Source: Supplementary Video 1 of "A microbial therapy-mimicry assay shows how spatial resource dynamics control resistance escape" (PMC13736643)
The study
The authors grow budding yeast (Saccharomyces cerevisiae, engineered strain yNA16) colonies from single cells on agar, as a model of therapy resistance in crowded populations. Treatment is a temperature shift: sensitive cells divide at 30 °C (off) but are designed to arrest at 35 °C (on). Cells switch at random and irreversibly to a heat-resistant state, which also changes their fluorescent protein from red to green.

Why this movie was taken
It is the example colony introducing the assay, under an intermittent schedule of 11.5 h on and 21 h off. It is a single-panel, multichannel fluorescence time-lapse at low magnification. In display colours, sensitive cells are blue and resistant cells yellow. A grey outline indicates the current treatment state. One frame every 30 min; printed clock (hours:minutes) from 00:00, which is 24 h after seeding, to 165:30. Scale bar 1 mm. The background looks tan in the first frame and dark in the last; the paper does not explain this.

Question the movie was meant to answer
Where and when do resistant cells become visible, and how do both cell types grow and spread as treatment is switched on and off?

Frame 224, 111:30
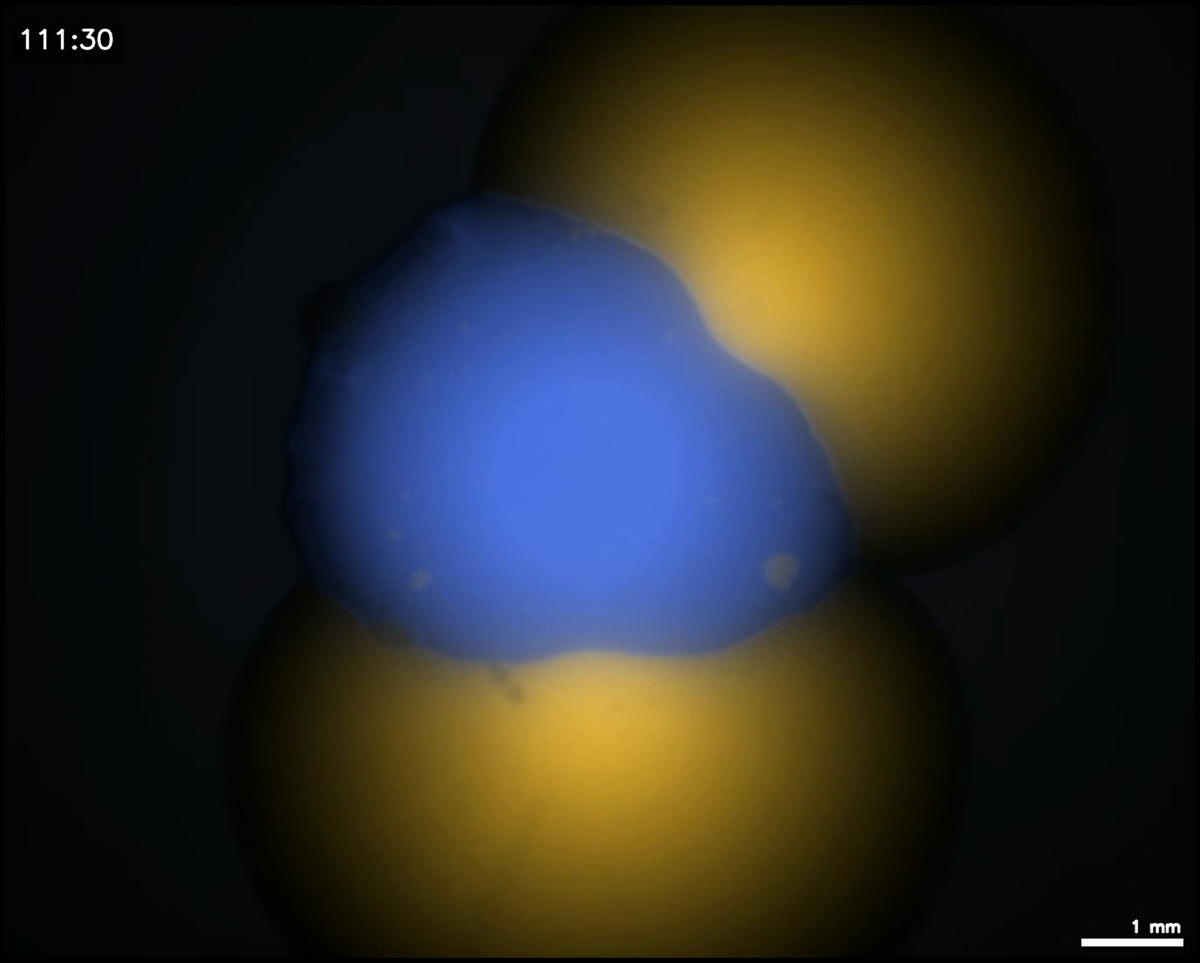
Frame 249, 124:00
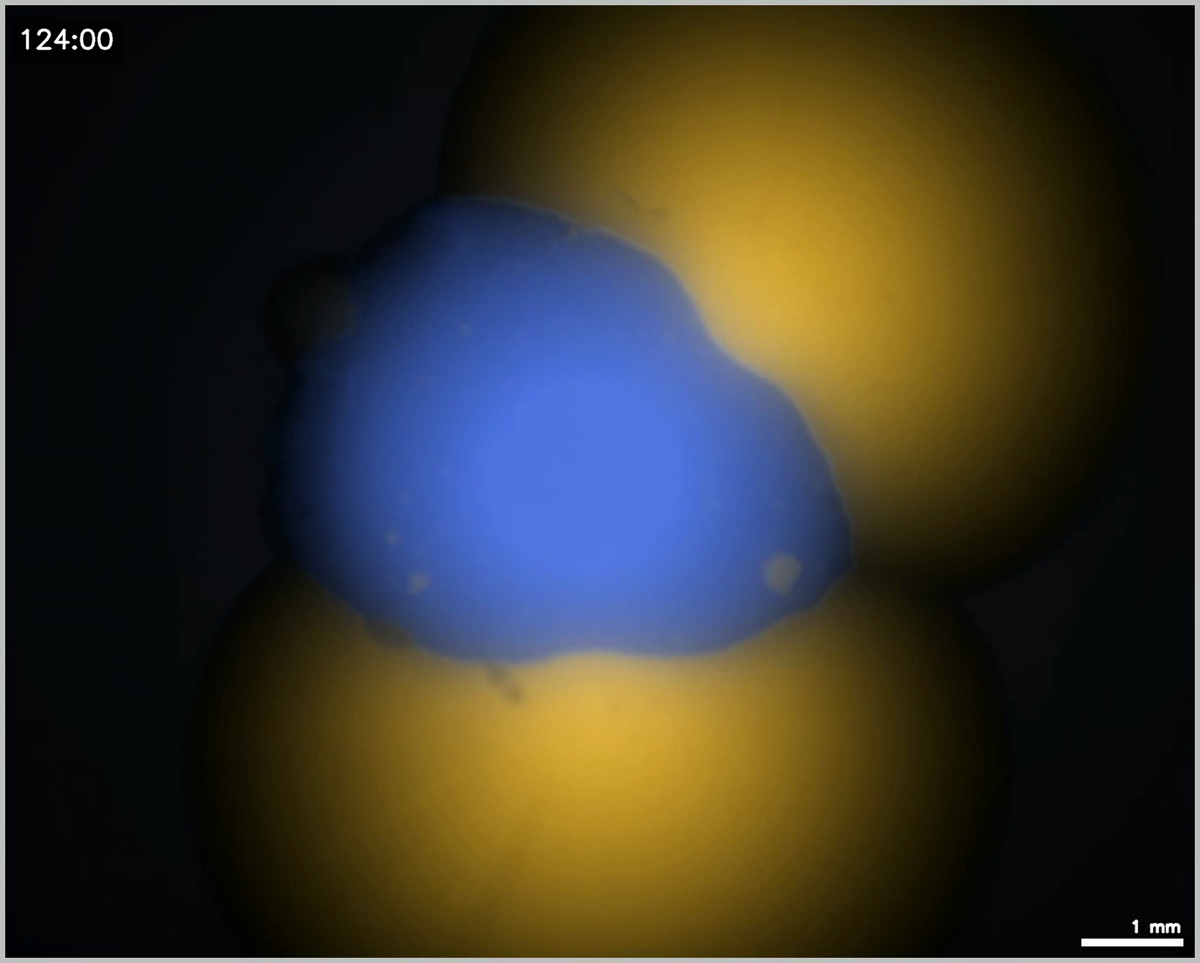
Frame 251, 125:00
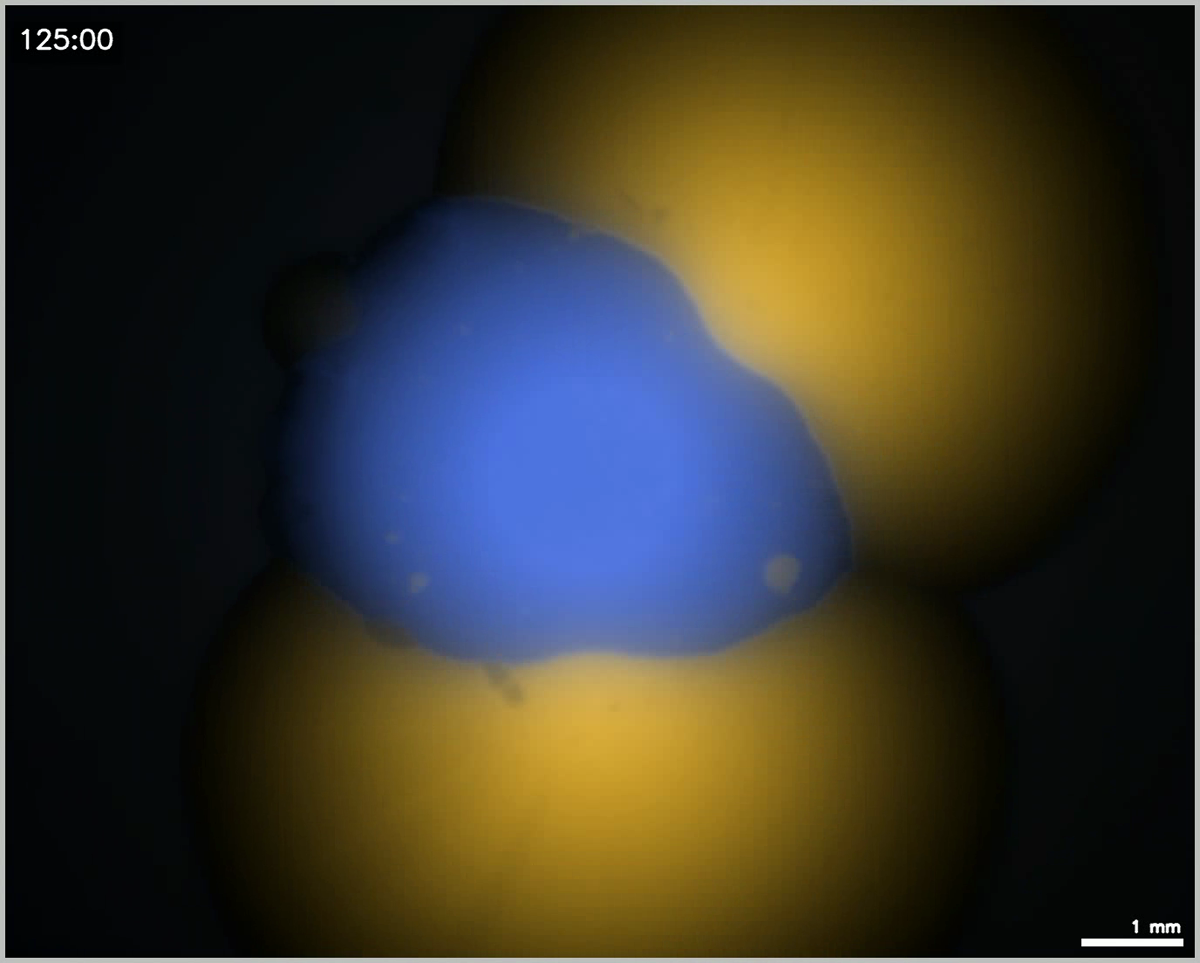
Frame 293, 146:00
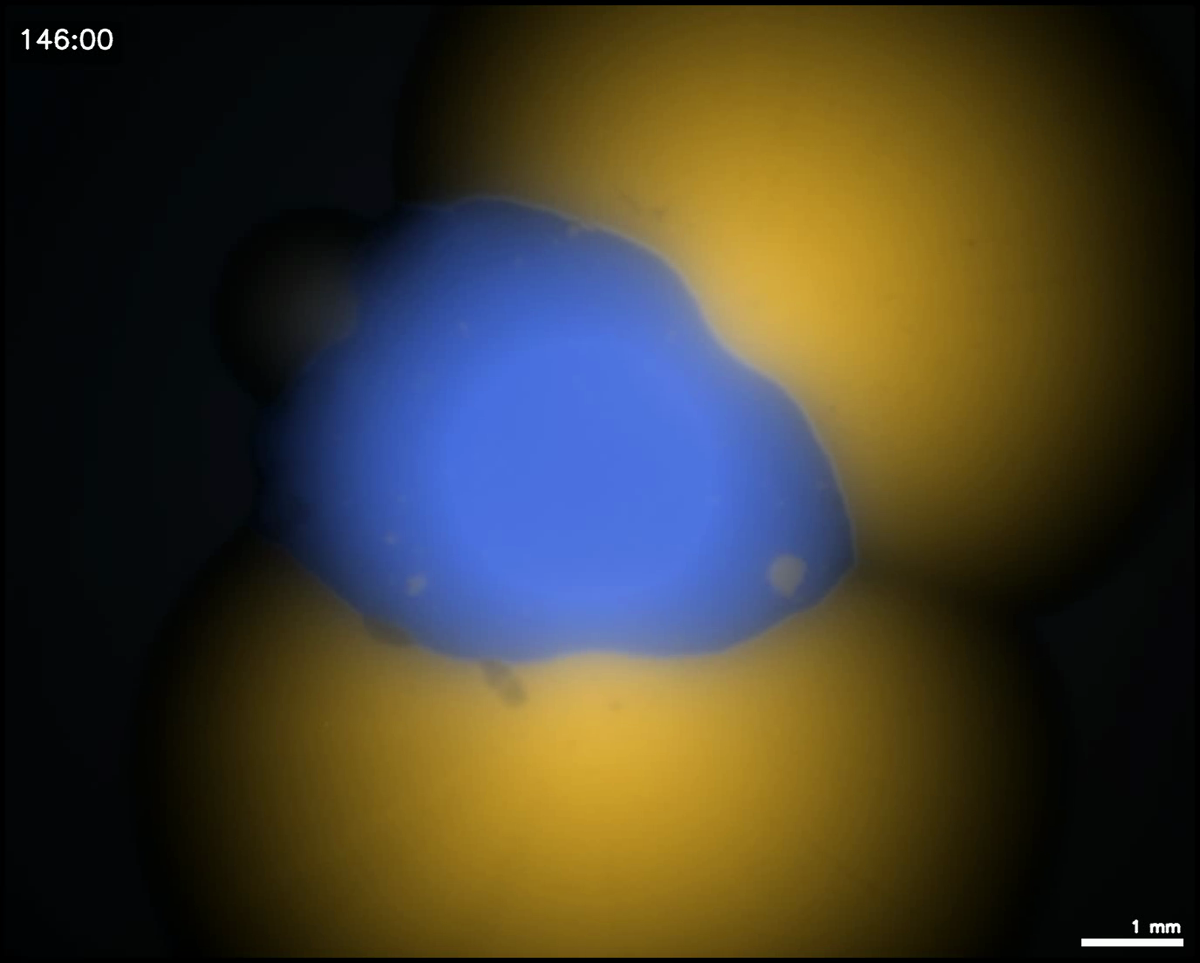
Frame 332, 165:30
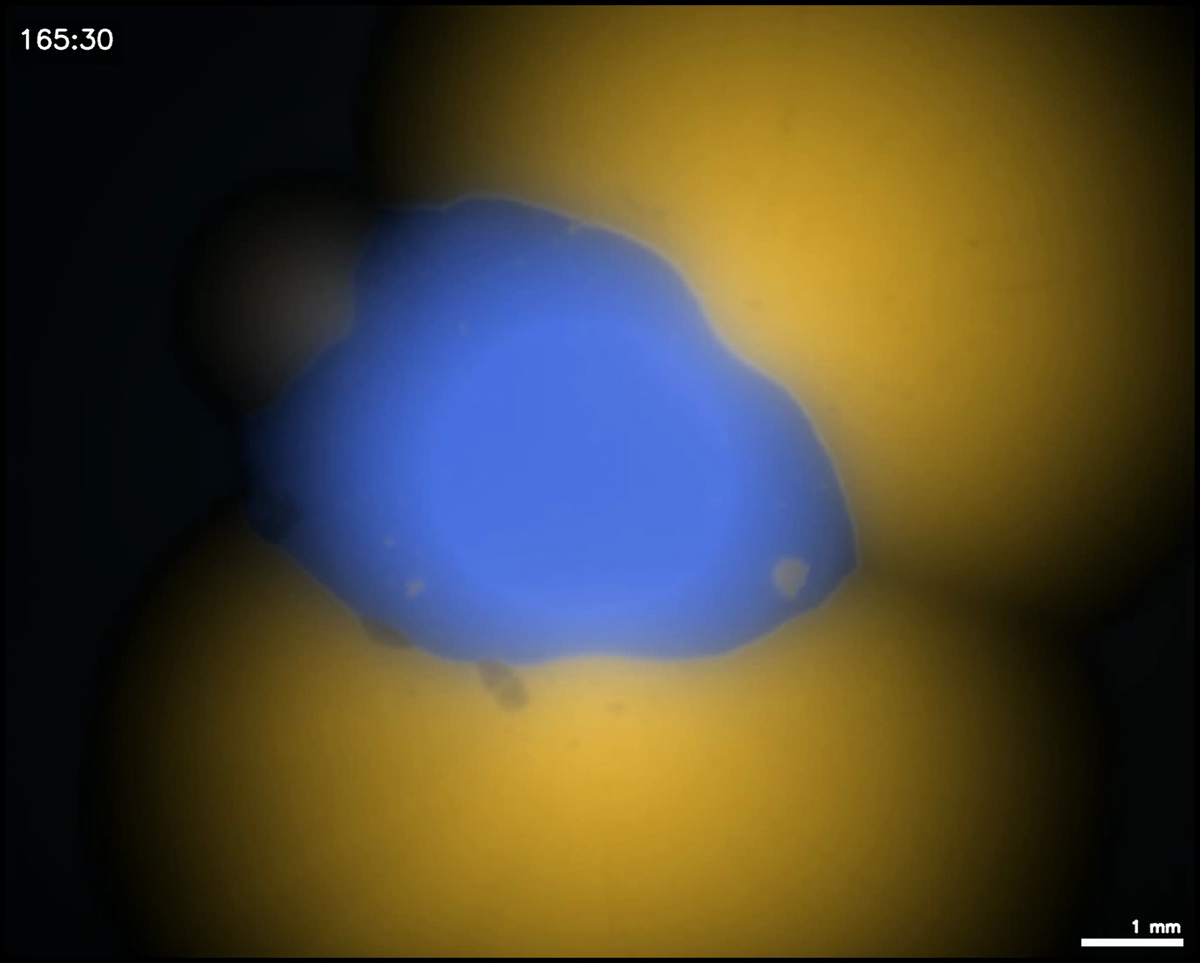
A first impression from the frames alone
A late rim lineage spreads through heat with almost no signal from either marker. Seen: a short stretch of rim without the sensitive signal of its neighbours appears near 98:00, bulges from about 102:30 and reaches about 2.4 mm by 165:30. It keeps advancing late in the 115:30 and 148:00 heatings, when sensitive rim normally stalls. Its signal stays weak and nearly equal in both channels, while the older clones were strongly resistant-marked when no wider. Known: the designed switch should exchange one marker for the other. Inference: its growth fits heat resistance but its markers do not fit the designed switch. It could be a suppressor or revertant of the heat block with lost or silenced reporters, a faulty recombination that deleted both reporters, or a contaminating microbe. The equal grey signal may be only autofluorescence, so 'double-positive' and 'double-negative' are both open.

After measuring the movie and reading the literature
A few heat-proof yeast clones show both colours
One late outgrowth keeps growing while nearby heat-sensitive yeast stalls and shows the resistant and sensitive colours about equally; one similar outgrowth was found in the five other colonies opened, but no clone was genetically tested, so the cause is unknown.

No clone was genotyped or regrown, so the cause below is inference. In this assay, yeast cells that become heat resistant should also trade a red protein (shown blue) for a green one (shown yellow). The first reader noticed a late dome that appeared to have almost neither.

The dome is real, one of three large domes in this movie. A gap in the blue rim appears near 98 h, swells by about 102 h and reaches about 2 x 2.5 mm. It advances 20-32 um/h over frames 213-296, against 1-10 um/h for trackable sensitive rim just above it and 3-5 um/h for another sensitive line after heating ends. Some rim lines moved faster late, probably because other domes overran them. Sensitive cells stall chiefly after each heating ends, as the authors' fitted delays predict, so the reader's window needs shifting. Growth through that stall supports, without proving, heat resistance.

The colour claim changes more. Every clone is faint near its edge. At equal depth the dome's yellow is about half to nine tenths of a yellow clone's, and its blue about a quarter of sensitive rim, where yellow clones show almost none. Scattered light does not explain this: at equal distance from blue cells its blue-to-yellow ratio is about 1.0, against 0.33 falling to 0.05 in two yellow clones. It looks dimly double-marked, but the adjusted display prevents calibration.

Among five other movies, one (Video 2) holds a clear grey dome and two (Videos 2 and 13) hold cream clones: 2 grey and 2 cream of 13 measured domes. Under continuous treatment the Video 2 grey dome advanced as fast as yellow neighbours. It began as a pale disc within the colony, which argues against contamination there. The main-movie dome has no such visible origin. Against fixed types, ratios drift bluer with time.

My best explanation, at about 40%, is an incomplete switch. In the published construct a second recombinase restores CDC26 and turns on an extra green cassette; acting without loss of the red cassette, it would leave both colours. A contaminant, a mutant with reduced reporters, and rising red signal in a normal clone remain possible.

The text I read treats the population as two states and mentions no mixed clones, but no figure could be viewed and the supplements were only keyword-searched. The nearest paper opened, PMC9789051, gave no match for my terms. Imperfect recombinase reporters are a familiar kind of problem. Picking grey clones, testing growth at 35 °C and sequencing both cassettes and CDC26 would decide it.

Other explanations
1. Contaminating microbe with broad autofluorescence (about 18%). For: smooth grey dome, near-equal channels, late rim start. Against: yellow about half or more of a normal clone per depth; the Video 2 counterpart starts inside the colony; authors say contaminated colonies were excluded from analysis. Not excluded for the main movie.
2. Suppressor, petite or other mutant with reduced or lost reporters, seen partly as autofluorescence (about 18%). For: fits heat growth and dim signal. Against: a plain suppressor should stay red without green.
3. Normally switched clone with extra red-channel signal (about 17%). For: red rises with time in cream clones and in the Video 2 grey dome. Against: neighbouring yellow clones of similar depth stay near 0, and the grey dome already has ratio about 1 at frame 200.
4. Artefact of glare, lookup table or overlap (about 7%). For: unknown display scaling. Against: same-frame yellow clones and the distance-matched control; the dome extends beyond the old colony.

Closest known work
Nearest paper opened: PMC9789051 (Nat Commun 2022; keyword search only). Same: fluorescence-coupled synthetic mutations and resistant lineages in dense populations. Differs: no match for dark, leaky, revertant, contaminant or suppressor. Left as new: only the example of mixed-colour escaping clones in this assay.
Not opened: PMC4345821, permanent red-to-green switch reporting lost silencing in yeast; same reporter type, different question. PMC4319823, single-site suppressors of a temperature-sensitive fission yeast mutant; same idea of regained heat growth, no colour reporter or colony. PMC11767389, petite yeasts tolerating antifungals; no heat or mixed markers.
That recombinase reporters can be leaky or incomplete is established knowledge, not checked in an opened paper.

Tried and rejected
'Almost no signal from either marker' was rejected at matched depth, though the dome is dimmer in absolute terms. Glare was rejected as the sole cause. A second dark patch on the left rim stays blue-tinted and does not become a dome. A dark bulge in Video 10 is blue sensitive-coloured growth. Back-dating the founding point was inconclusive. Small grey domes in Videos 11 and 12 were not counted. My earlier wording of distinct or heritable colour classes was dropped because the ratios drift with time.

